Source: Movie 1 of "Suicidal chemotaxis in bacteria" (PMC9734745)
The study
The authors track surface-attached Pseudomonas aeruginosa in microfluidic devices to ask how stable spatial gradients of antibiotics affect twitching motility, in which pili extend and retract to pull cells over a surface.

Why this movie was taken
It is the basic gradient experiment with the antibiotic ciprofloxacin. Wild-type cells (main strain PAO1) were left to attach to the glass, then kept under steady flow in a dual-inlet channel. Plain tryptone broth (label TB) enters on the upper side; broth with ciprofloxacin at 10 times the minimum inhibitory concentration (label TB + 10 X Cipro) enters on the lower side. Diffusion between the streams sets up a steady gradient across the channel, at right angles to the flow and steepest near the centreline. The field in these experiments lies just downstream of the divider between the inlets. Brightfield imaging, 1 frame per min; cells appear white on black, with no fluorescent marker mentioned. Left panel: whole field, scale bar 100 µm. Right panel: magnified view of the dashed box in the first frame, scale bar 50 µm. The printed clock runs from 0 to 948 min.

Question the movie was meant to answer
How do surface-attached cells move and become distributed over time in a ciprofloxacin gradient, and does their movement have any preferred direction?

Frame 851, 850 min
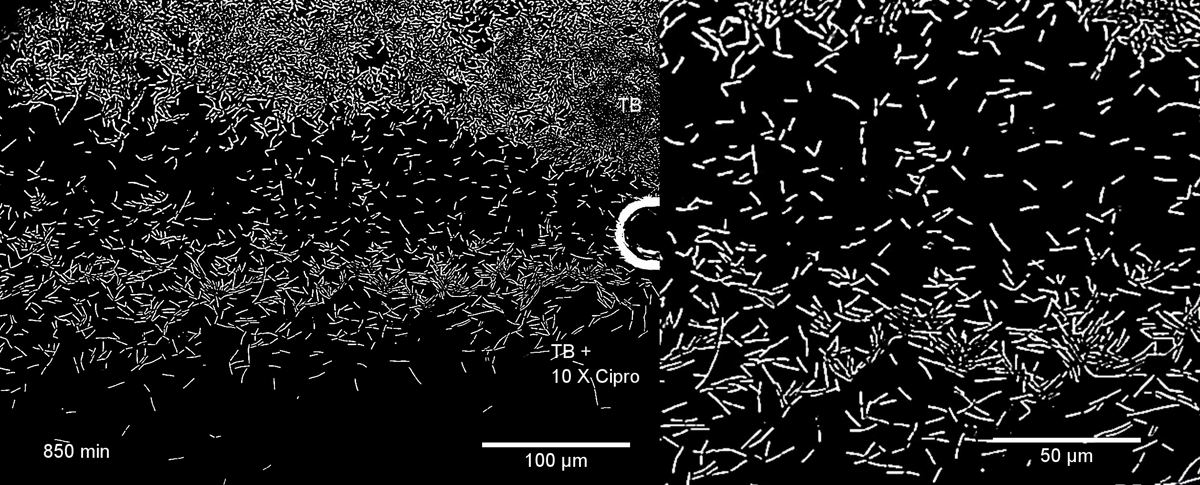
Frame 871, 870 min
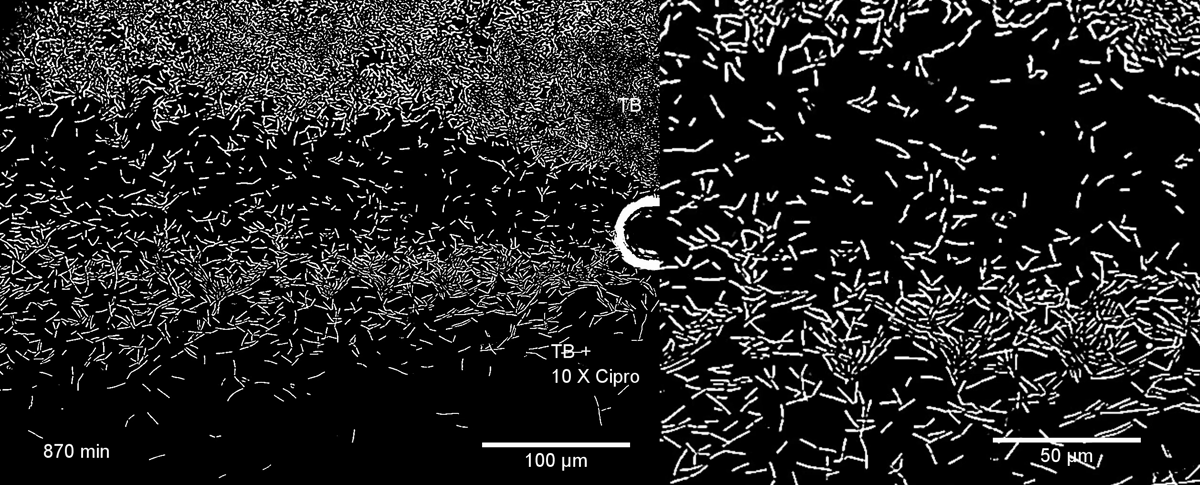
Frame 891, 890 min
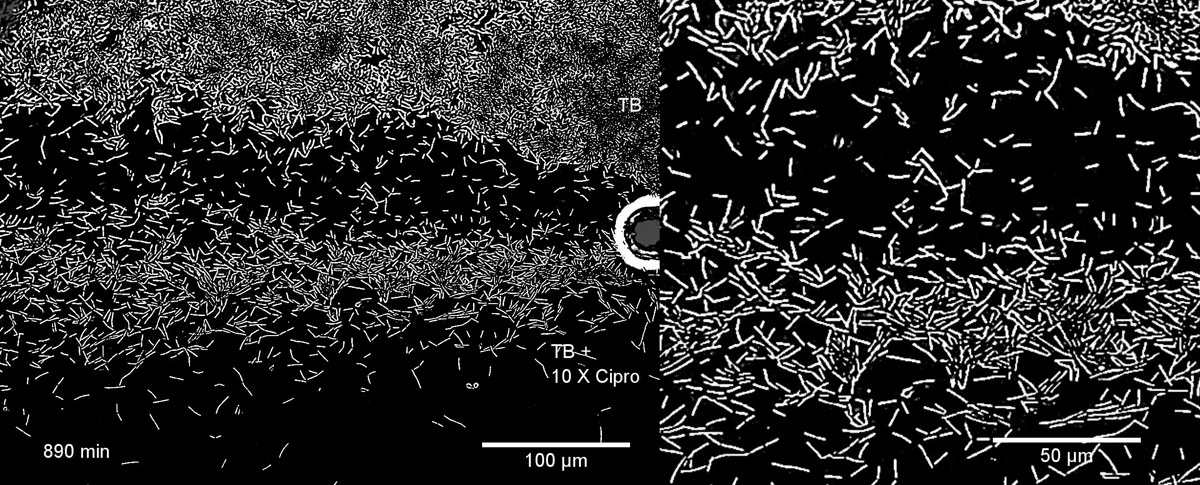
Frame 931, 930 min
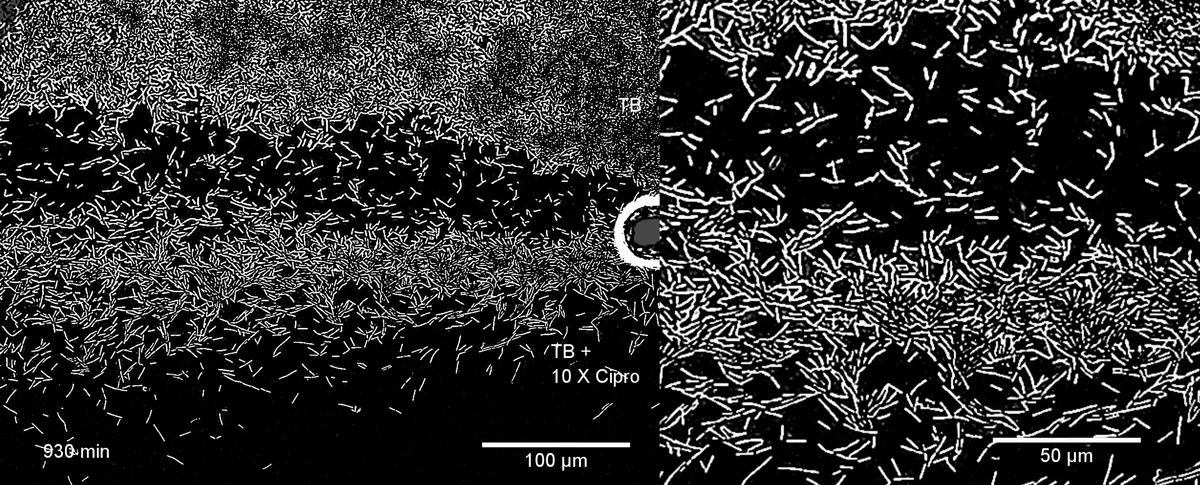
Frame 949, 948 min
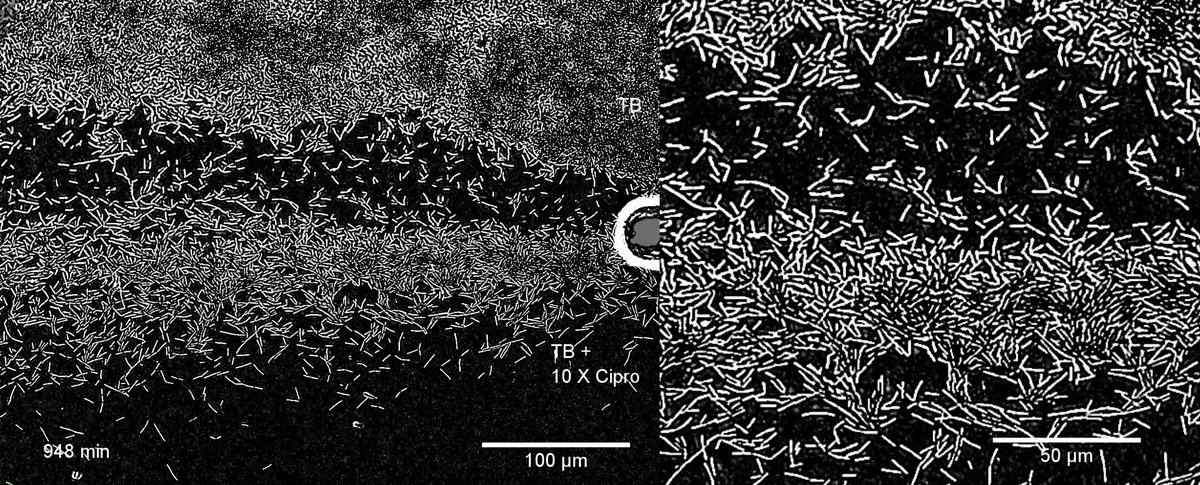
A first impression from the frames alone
Movement stops in the crowded core while cells at higher dose keep advancing, and the band backs up toward the broth. Seen: net drift in the packed core falls to about 0.06 µm/min and then to none, yet cells 50-90 µm in, at higher dose, still move up the gradient. The densest zone shifts from about 25 µm to within 15 µm of the centreline. Inference: if drug alone stopped twitching, the deeper cells should stop first. Crowding is therefore the better explanation, with arrivals queueing behind a jam. The peak position would then report traffic and not a preferred dose.

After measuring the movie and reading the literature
Cells in crowded band move without direction
In one film, bacteria in the packed band on the antibiotic side keep twitching but late on lose almost all net movement towards the drug; whether crowding is the cause is not settled.

Pseudomonas cells twitch from broth towards ciprofloxacin and gather in a band just past the centreline. The first reader saw movement stop in the core while deeper cells advanced, and read it as a traffic jam. The experiments that would settle the cause (fewer founders, a dye, sparsely labelled cells) cannot be run on these files, and the matched-density test I could run came out partly against crowding alone.

What is seen, in one movie. Net drift at 0-15 µm fell from +0.246±0.020 to -0.003±0.030 µm/min (711 and 512 cell steps). At 0-10 µm, movers went from about 150 up and 73 down to about 63 and 53. At 50-90 µm, at higher dose, drift was still +0.102±0.013 (2101 steps), although 30-50 µm lost drift too. The divider moved under 1 µm, and a synthetic control shows drift is recoverable in dense frames.

Movement did not stop. In the last window 116 of 141 steps at 0-10 µm exceeded 0.25 µm/min, against 167 of 346 at 30-53 µm. Yet the image at 0-30 µm did become more static than before (persistence 0.21 to 0.31 at 0-10 µm, 0.41 to 0.51 at 20-30), so some slowing is real. Image gain also rose in that window.

The back-up is mainly thickening: the broth-side edge advances about 18 µm while the drug-side 80% edge stays. In Movie 5 the peak moves deeper instead.

Cause is untested. For crowding: drift falls with local density in 8 of 8 overlapping fits, 7 beyond 2 SE. Against: at equal density, drift is +0.226 on the broth side but about zero at 10-30 µm; sparse late cells there moved down-gradient (42 steps), dense late cells at 0-10 µm were still biased (195 steps), and speed-density slopes have mixed sign. Density and time rise together. I put crowding at 40%, with exposure time, a changed chemical field and tracking as live rivals.

PAO1 in Movie 2 repeats the loss of drift; PA14 and PAK were uninformative, so 1 of 3 panels.

The paper already says bias decays as the surface crowds and tracking gets hard, and Fig. S11A shows the band widening. A later paper opened in passages says packed groups stifle movement. What is left is the depth-resolved drift map. Fig. 4 and the images of S2, S16 and S17 were not opened.

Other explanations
1. Exposure time or drug damage removing bias (about 25%). For: depth predicts lower speed; drift falls with time at matched density in part of the core. Against: 50-90 µm keeps drift late (N 2101); core time terms weak (-0.026±0.023, -0.036±0.020) and positive at 50-90 µm; Fig. S3 shows cells motile for hours at hundreds of times MIC. Age since arrival not measured.
2. Changed chemical field: displaced interface, cell products or altered local gradient (about 20%). For: drift at equal density depends on position with a minimum at 10-30 µm; the paper shows repulsion by cell products and bias following gradient steepness. Against: divider fixed and flanks keep bias. No dye channel, not excluded.
3. Tracking or gain artefact as main cause (about 15%). For: half of cells linked; gain rises in the last window; authors call tracking difficult. Against: decline already present at 901-925; synthetic control.
4. Division rather than arrivals building the broth-side edge: not separable; lineage not traced.

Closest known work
PMC9734745 (source, opened): same decay of bias with crowding, pooled, and the widening in Fig. S11A; depth and density not resolved.
PMC11371657 (opened, passages only): same assay type with succinate; densely packed groups 'help to stifle movement', and division crowds the surface. No antibiotic band in those passages.
Left as new: only the depth-resolved drift map, with bias lost in the core and kept at 50-90 µm, and movement retained.
Not opened: Meacock et al., Nat Phys 2021, 'Bacteria solve the problem of crowding by moving slowly' (seen as a reference), likely nearer still; PMC6877613 (E. coli chemotaxis at high density); PMC11868832 (twitching collisions, pilU).

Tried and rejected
Full stop in the core: rejected (116 of 141 steps moving), though some slowing is real. Local density alone setting drift: not supported at matched density. Peak relocation: mostly a flat-top effect. Stage drift: under 1 µm; one drift script failed. Divider detection in other movies unreliable at first, redone. First Movie 2 script crashed on sparse frames, rerun. Movie 2 at about 0.74 px/µm is too coarse for a density test. Searches gave no closer open paper.

